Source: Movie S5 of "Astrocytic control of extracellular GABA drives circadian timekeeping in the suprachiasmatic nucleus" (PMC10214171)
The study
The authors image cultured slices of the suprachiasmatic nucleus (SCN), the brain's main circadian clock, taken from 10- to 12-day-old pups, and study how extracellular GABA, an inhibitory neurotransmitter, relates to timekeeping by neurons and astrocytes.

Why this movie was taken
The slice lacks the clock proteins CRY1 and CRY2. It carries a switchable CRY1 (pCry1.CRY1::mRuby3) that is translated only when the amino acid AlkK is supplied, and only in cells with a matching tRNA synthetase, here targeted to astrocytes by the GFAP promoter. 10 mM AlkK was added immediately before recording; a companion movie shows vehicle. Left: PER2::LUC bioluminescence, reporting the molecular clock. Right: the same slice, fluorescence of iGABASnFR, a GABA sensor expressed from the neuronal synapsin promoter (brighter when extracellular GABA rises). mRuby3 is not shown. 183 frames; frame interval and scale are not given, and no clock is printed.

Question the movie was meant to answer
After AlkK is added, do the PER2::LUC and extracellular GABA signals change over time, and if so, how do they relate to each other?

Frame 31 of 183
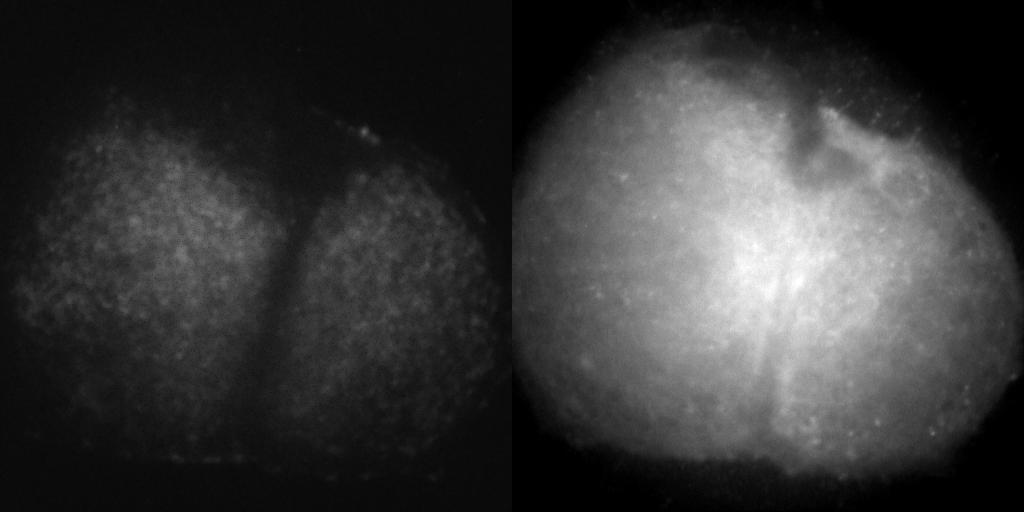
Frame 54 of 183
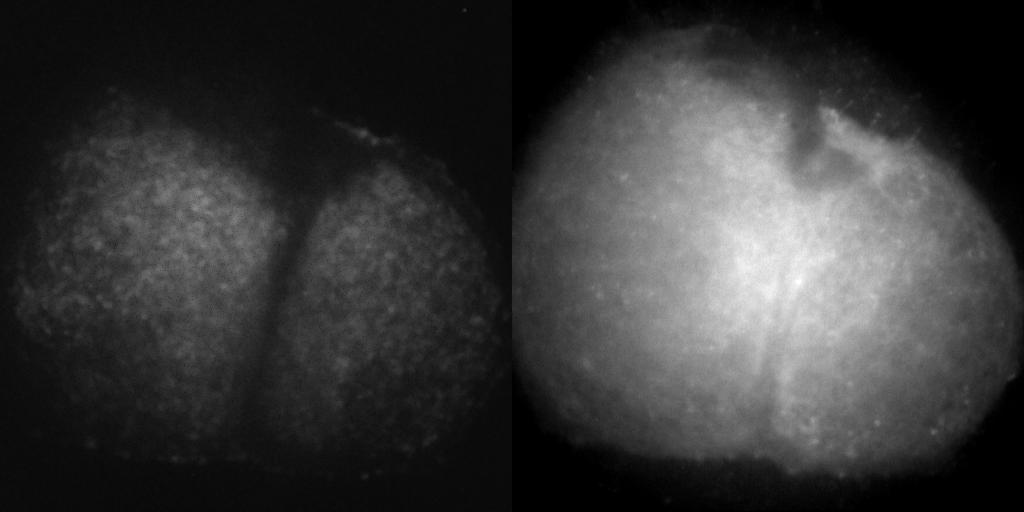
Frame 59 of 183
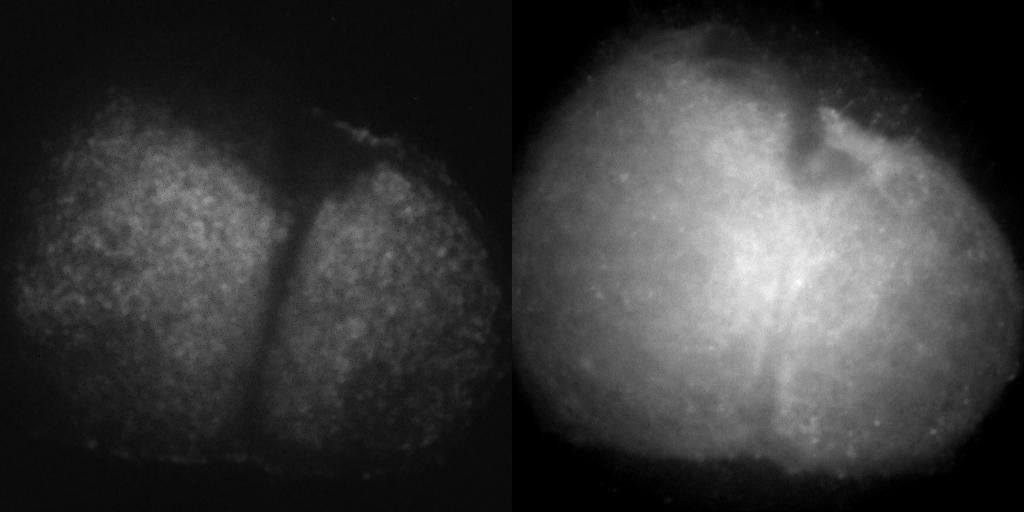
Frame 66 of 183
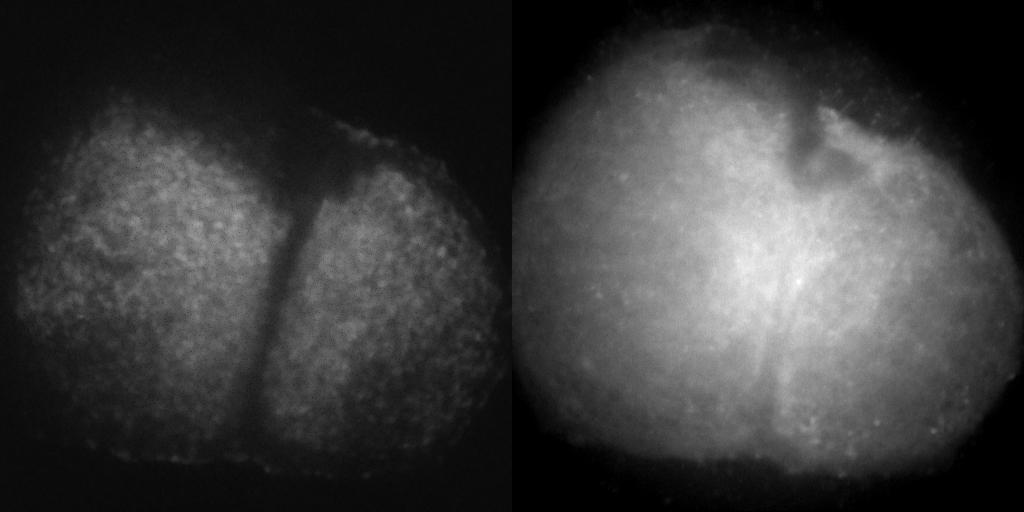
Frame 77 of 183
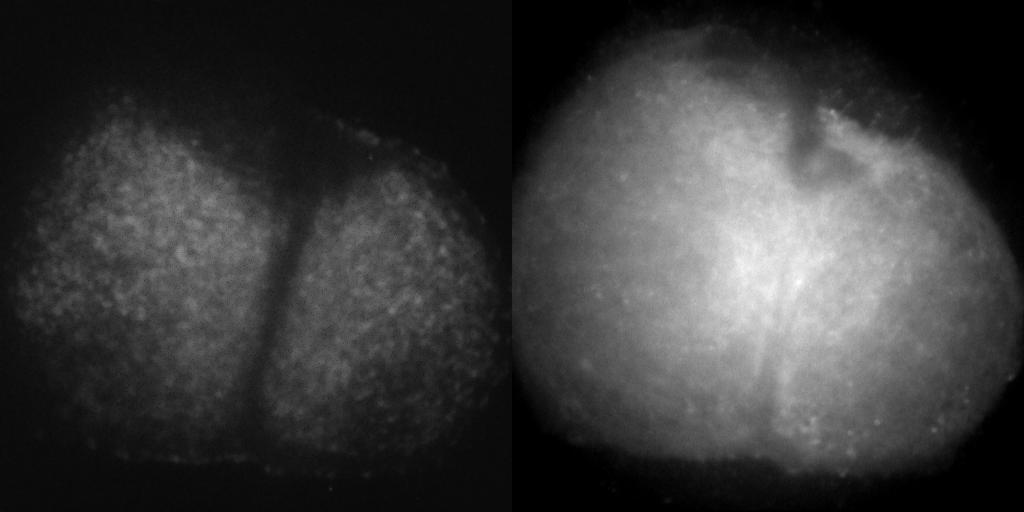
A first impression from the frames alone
The lead of extracellular GABA over PER2 seems to widen over the first cycles. Frames: GABA maxima near 38, 89 and 143 come about 3, 8 and 11 frames before the PER2 troughs near 41, 97 and 154. GABA minima near 64, 116 and 173 come about 4, 7 and 7 frames before the PER2 peaks near 68, 123 and 180. PER2 spacing is steady at 55-57 frames, while the first GABA intervals are shorter (51-54). Inference: the GABA rhythm, perhaps set by astrocytic uptake, may need a cycle or two to settle into its phase with mostly neuronal PER2. That would suggest a looser link than GABA directly setting PER2, or PER2 directly setting GABA. Extrema of a 4-7% rhythm are broad, and slow bleaching moves maxima earlier, so this is a weak but specific lead.

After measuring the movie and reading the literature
Daily imaging disturbance mimics a widening GABA lead
In this one slice the GABA signal seems to run further ahead of the clock protein each cycle, but the recording also contains a small brightness disturbance repeating every 24 hours, and allowing for it removes most or all of the apparent change.

After CRY1 is switched on in astrocytes of a clockless SCN slice, PER2 and extracellular GABA both begin to cycle. The first reader saw GABA extrema precede PER2 extrema by about 3 frames at first and up to 11 later, and suggested that the GABA rhythm settles slowly into phase.

The limits come first. There is one AlkK movie, with six extrema. The only correction taken from another movie, a template folded from the vehicle slice, leaves 1.5-2.5 frames of widening per cycle, above zero in 5 of 6 fits.

The raw numbers are real: leads of 3.7, 3.3, 8.4, 6.8, 11.1 and 10.6 frames of 30 min, a fitted widening of 2.25-3.0 frames per cycle. But the GABA trace also jumps across the whole slice, down about 2% at frames 10, 58, 106 and 154 and up about 1% at 35, 83, 131 and 179: 8 of 8 at exactly 24-h spacing. Jumps of the same sign accompany them in the bioluminescence panel, some small. The arrhythmic vehicle slice shows the same alternation in both panels, apart from two 50-frame intervals. Wild-type S1 clearly lacks it, and S2-S3 probably do. A CRY1-driven slice runs near 28 h, and two unlike reporters should not jump together within a frame, so I infer an external daily disturbance. Its physical cause is untested.

Such a wave slides about 8 frames earlier in each 28-h cycle and drags broad GABA extrema forward. Among periods of 34-63 frames, 48 fits best and cuts the residual threefold. Including it leaves -0.75 to +0.75 frames per cycle, with zero inside 6 of 6 intervals; removing free steps at the jump times does the same in 6 of 6. These corrections are fitted on the same trace, but injected true drifts are recovered with the square wave. A constant lead plus the wave simulates 2.3 of the 3.1 frames per cycle observed. Half-height crossings then lead by 10, 8, 11, 8 and 7 frames. Two of four regions overshoot to slightly negative drift.

Wild-type S1 keeps a constant lead of 11-12 frames. The paper says GABA phasing is immediately like that of a competent SCN. Its group plot shows a short first gap, unremarked. Here a first-maximum compression is unresolved, since the first minimum points the other way.

So the looser-coupling idea has no support from this slice, although a small residual drift is not excluded. Long-period slices should be checked for 24-h disturbances before phases are compared by cycle.

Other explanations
1. True settling over several cycles (about 7%): for, the drift left by the S4 template (5 of 6 fits); against, zero drift with the square wave and with steps (12 of 12 fits).
2. Short lead at the first maximum only (about 15%): for, corrected first-maximum lead is 3.4 (2.4-7.4) with the square wave and 4.6-7.2 with steps removed, against about 8 later, and Fig. 5F shows about 1 h by eye; against, the first minimum leads by 11-13, crossings show no compression, and intervals overlap. Wild-type S2 also gives a short first lead (5-6, then 10-11 frames), so a record edge can produce it.
3. Bleaching or detrending alone: degrees 1-3 leave 2.25-3.0 frames per cycle; not sufficient.
4. Noise on broad extrema alone: simulated upper bound 1.2 frames per cycle; not sufficient.
5. A biological response to an external 24-h cue: not excluded, but one-frame uniform jumps in luciferase and fluorescence, also in a clockless slice, make it unlikely (about 3%).

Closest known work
Nearest: PMC10214171 (opened, the source). Same slice type; reports antiphase GABA and immediate first-cycle phase; does not discuss the lead by cycle or any 24-h jumps. What is left as new is only the technical point that movies S4 and S5 carry a 24-h disturbance.
PMC9407638 (opened by keyword): CRY1 translational switching in SCN, acute PER2 decline and time to rhythm; passages read have no GABA signal.
PMC9295834 (opened by keyword): astrocytes initiate rhythms in Cry-deficient SCN, more slowly than neurons, without setting phase; no GABA sensor in passages read.
PMC11731042 (opened by keyword): night-time astrocytic GABA production, same sensor; no initiation time course in the abstract or passage read.
PMC5290527 (not opened; search abstract): PER2-calcium phase relation altered in Cry1/Cry2 knockouts.
A search for 24-h imaging artefacts in SCN slices found nothing matching.

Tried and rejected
Duplicated frames and saturation: minimum frame difference 1.56, 0.003% saturated. Drift: under 1.5 px, mostly in the first frames; about 0.1 px and a slight sharpness rise at the falls. Free 24-h cosine with free period: poorly separated, 50.25 or 58.5 frames by start frame. S4-folded template: incomplete correction, reported as adverse. Sensitivity for calling S1-S3 free of jumps: an injected 2% wave is detected in 48/48 onsets in S1, 43/48 and 40/48 in the S2 and S3 baselines, but only 30/48 and 35/48 after treatment, so absence is firm for S1 and likely for S2-S3. GABA background is clipped to zero, so there is no lamp reference off the tissue.

